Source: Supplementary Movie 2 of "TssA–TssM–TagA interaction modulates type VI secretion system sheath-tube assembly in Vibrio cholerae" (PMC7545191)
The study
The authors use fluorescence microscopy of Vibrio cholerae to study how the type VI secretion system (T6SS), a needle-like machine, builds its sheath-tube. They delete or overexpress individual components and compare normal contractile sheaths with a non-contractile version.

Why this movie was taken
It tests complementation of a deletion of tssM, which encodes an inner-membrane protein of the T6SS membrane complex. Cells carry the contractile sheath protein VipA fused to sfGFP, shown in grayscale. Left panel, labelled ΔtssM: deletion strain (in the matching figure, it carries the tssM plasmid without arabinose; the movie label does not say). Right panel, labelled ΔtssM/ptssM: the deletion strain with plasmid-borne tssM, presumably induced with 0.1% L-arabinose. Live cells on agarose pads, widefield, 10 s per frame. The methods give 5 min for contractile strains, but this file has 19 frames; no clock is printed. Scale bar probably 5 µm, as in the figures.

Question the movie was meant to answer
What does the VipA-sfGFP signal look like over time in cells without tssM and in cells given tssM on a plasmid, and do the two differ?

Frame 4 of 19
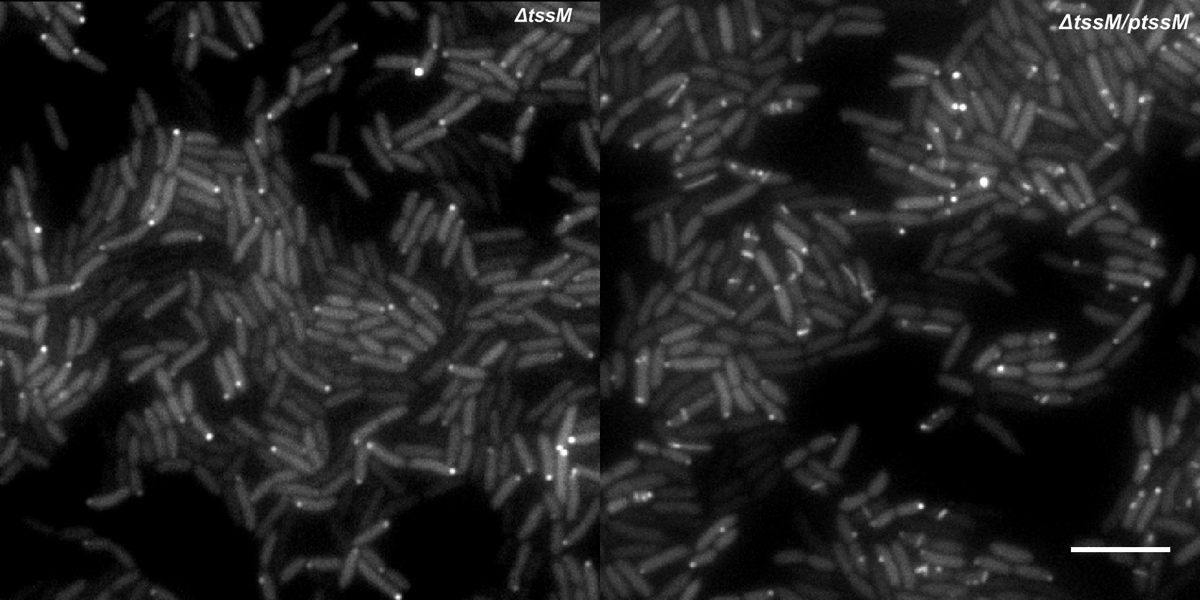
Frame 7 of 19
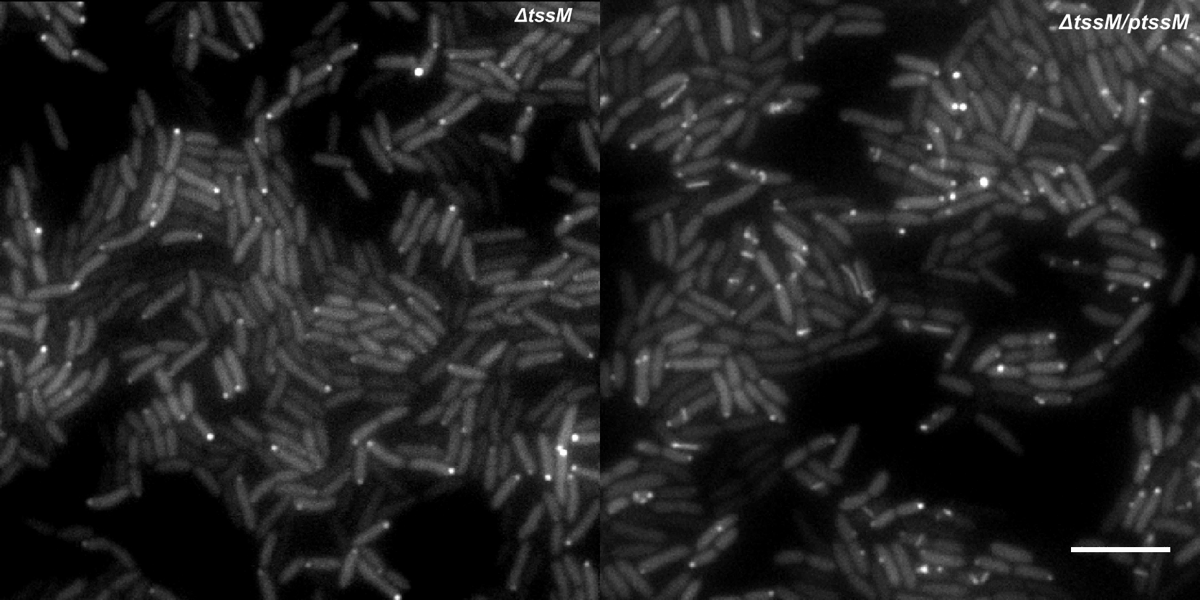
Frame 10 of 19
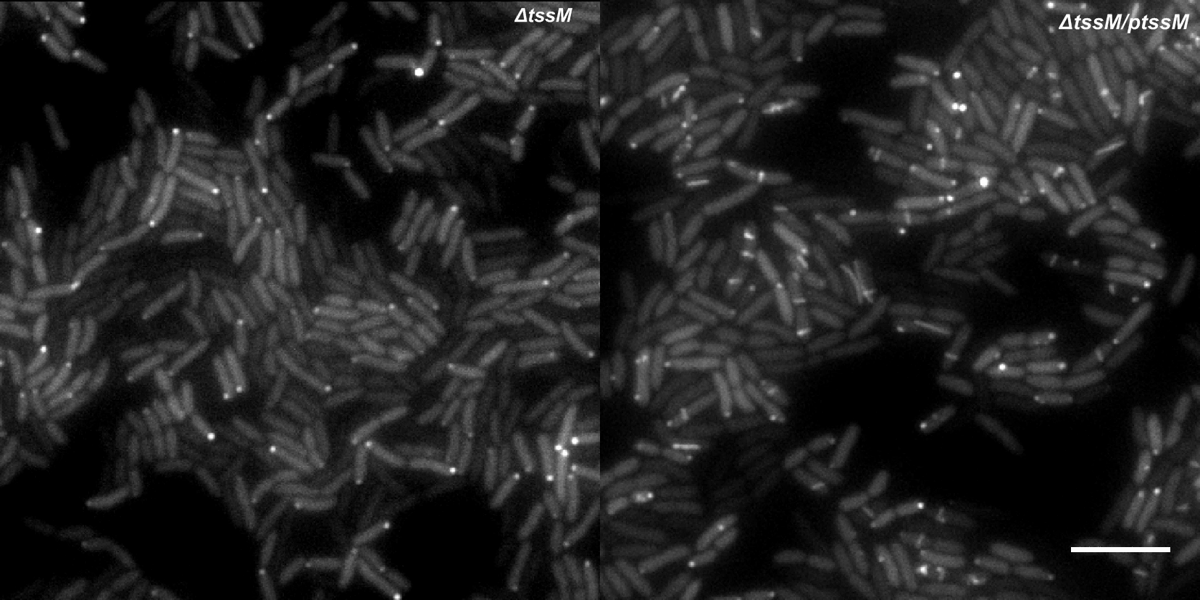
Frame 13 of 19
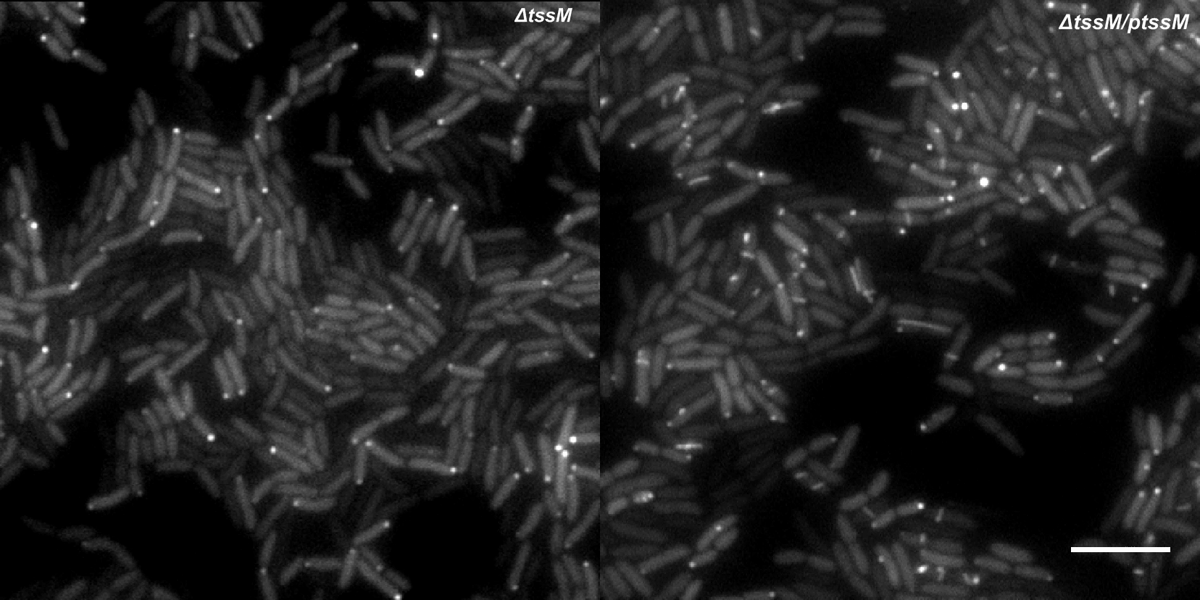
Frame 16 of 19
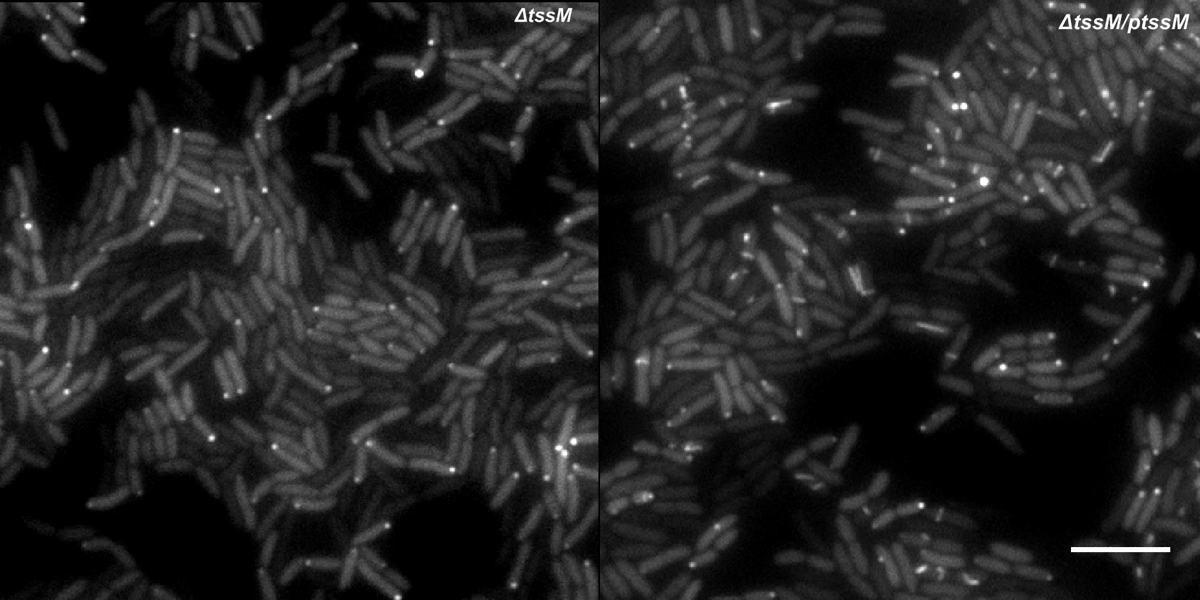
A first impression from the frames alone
A stalled sheath resumes growth just after a second sheath in the same cell fires and starts to disappear. The lengthwise sheath sits at about 1.5 µm for roughly 50 s. The small crosswise bar near one pole of the same cell becomes compact and brighter between frames 7 and 8, moves toward that pole and dims. The long sheath restarts between frames 9 and 10 and grows to about 2.7 µm, while the small structure is gone by frame 14. The order suggests that one sheath's fate gates the other's growth. Recycling could refill a limiting pool of VipA/VipB or Hcp. Alternatively, the crosswise sheath physically blocked the path, since the restarted end advances into the region it had occupied. The notes explain the stall by the envelope and do not consider the second sheath. This is one cell, so coincidence is likely enough to need a test.

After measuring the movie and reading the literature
Paused secretion sheath slips and lengthens again
In two of seven clear long secretion sheaths in cholera bacteria given back the TssM protein, a sheath paused for about 50 seconds, swung round, lengthened and contracted; a second sheath changed shortly before in only one of the two cells, so the proposed link is not supported.

Two limits come first. Nothing in this movie labels the baseplate or TagA, so anchoring is inferred, and my attempt to locate where subunits are added failed its control.

The pause and restart are real. In the cell at x 890-955, y 316-338 the long sheath stays at 1.22-1.35 µm for frames 4-9, reaches about 2.5 µm at frames 12-13 and contracts to 1.58 µm at frame 14. The small bar becomes compact and brighter at frame 8 and is gone at frame 14. Whether it fired is less sure: its summed signal rose 29-45% at that step, more than contraction alone predicts.

The biology differs from the first reading. The tip that stalled was the right one, which had reached the right pole. The end that moves later is the left one, while the right stays put. The rod swings between frames 8 and 9, before it lengthens. This looks like a sheath that failed to terminate and slipped from its first anchor. One measurement sits badly with a simple version: on contraction the left end retracts most, so the right end was the better fixed.

The gate by the second sheath is not supported. The bar lay about 0.65 µm from the paused end. Free signal between them did not rise before the restart. One aperture suggested that the bar lost material at frames 9-10, but a fixed aperture and local contrast did not. A second cell rests at 0.75-0.85 µm, then turns and grows to 2.12 µm and contracts, with no compact second object from frame 4 until growth; the same measurement clearly detects the target's bar. So 2 of 7 clear long sheaths pause and restart, and a neighbour changes just before in 1 of those 2. The seven were chosen by eye from an automatic list. Instant re-use of subunits, Hcp supply, and a jolt from the neighbour cannot be excluded.

The behaviour is of a known kind. The source paper reports long pole-to-pole sheaths in this movie and a drifted anchoring point in deltatagA (Supp. Fig. 3d). PMC6745524 describes a deltatagA sheath that detaches, extends to cell length and contracts. What remains is two TssM-complemented cells with a pause of about 50 s before release. That fits the authors' suggestion that excess TssM ties up termination factors, but does not test it. Labelled baseplate and TagA, faster 3D imaging and many two-sheath cells would.

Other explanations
1. Recycled subunits restart growth (about 10%). For: the long sheath stops as the bar forms and free signal falls from about 51 to 43; PMC5511345 suggests pool-limited speed; one aperture shows a loss at f9-10. Against: fixed aperture and local contrast show no loss at f9-10; free signal does not rise; the stop is explained by reaching the pole; cell 2 restarts without a neighbour. Rapid re-use and Hcp supply cannot be seen.
2. Bar blocks the path (about 3%). For: the moving end does enter the bar's region at f12-13. Against: 0.65 µm gap at the pause; the end that stalled faced the other pole; the bar still exists when the end passes.
3. Bar's change at f7-8 dislodges the neighbour, swing at f8-9 (about 9%). For: order. Against: 1 of 2 cells, 10 s sampling, firing itself unproven.
4. Out-of-plane tilt or focus (about 5%). Against: stepwise end motion, stable neighbours. Not excluded in widefield, and cell 2's short phase crosses the cell, so part of its depth is hidden.
5. Second collinear sheath or other (about 3%). Against: contraction as one rod. Two cells divided by a septum: the sheath spans the midpoint.

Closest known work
NEAREST: PMC6745524 (opened, passages). V. cholerae deltatagA sheaths keep growing at the opposite membrane, tilt and bend; in Fig. 4C (described in text and legend, image not viewed) one detaches, extends to maximum cell length and contracts. Same: tilt, moving base, full-length growth, contraction. Left as new: two cases in TssM-complemented cells with a pause of about 50 s first.
PMC7545191 (source, opened): drifted anchoring point in deltatagA; LPPS with pTssM.
PMC5511345 (opened, passages): distal-end addition; fewer sheaths, faster growth. No alignment to a neighbour's firing in the passages read.
PMC6450956 (opened, passages): E. coli EAEC sheaths attached at both ends, contraction either way; reported absent in V. cholerae.

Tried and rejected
Fluctuation tracking failed its control. My first reading that the bar lost about 1,700 units at f9-10 is withdrawn: a fixed aperture does not show it. Half-cell mass balance drifts up to about 3% and is not used. Automatic pause counts are not used as rates: 4 hits in deltatssM and 9-19 in some other panels come from jumping segmentation, and the printout of the last panels was cut off; checks gave cluttered or no output. Of 19 places found as thin rods, most others were the scale bar, whole bright cells, short bars or duplicates. In the deltatagA event a bar reorients and grows while spots near its far end fade; it cannot be assigned to one cell with certainty, and taken at face value it would resemble the neighbour idea. Cells at x 820-900 and 760-840 were viewed and are not the target.

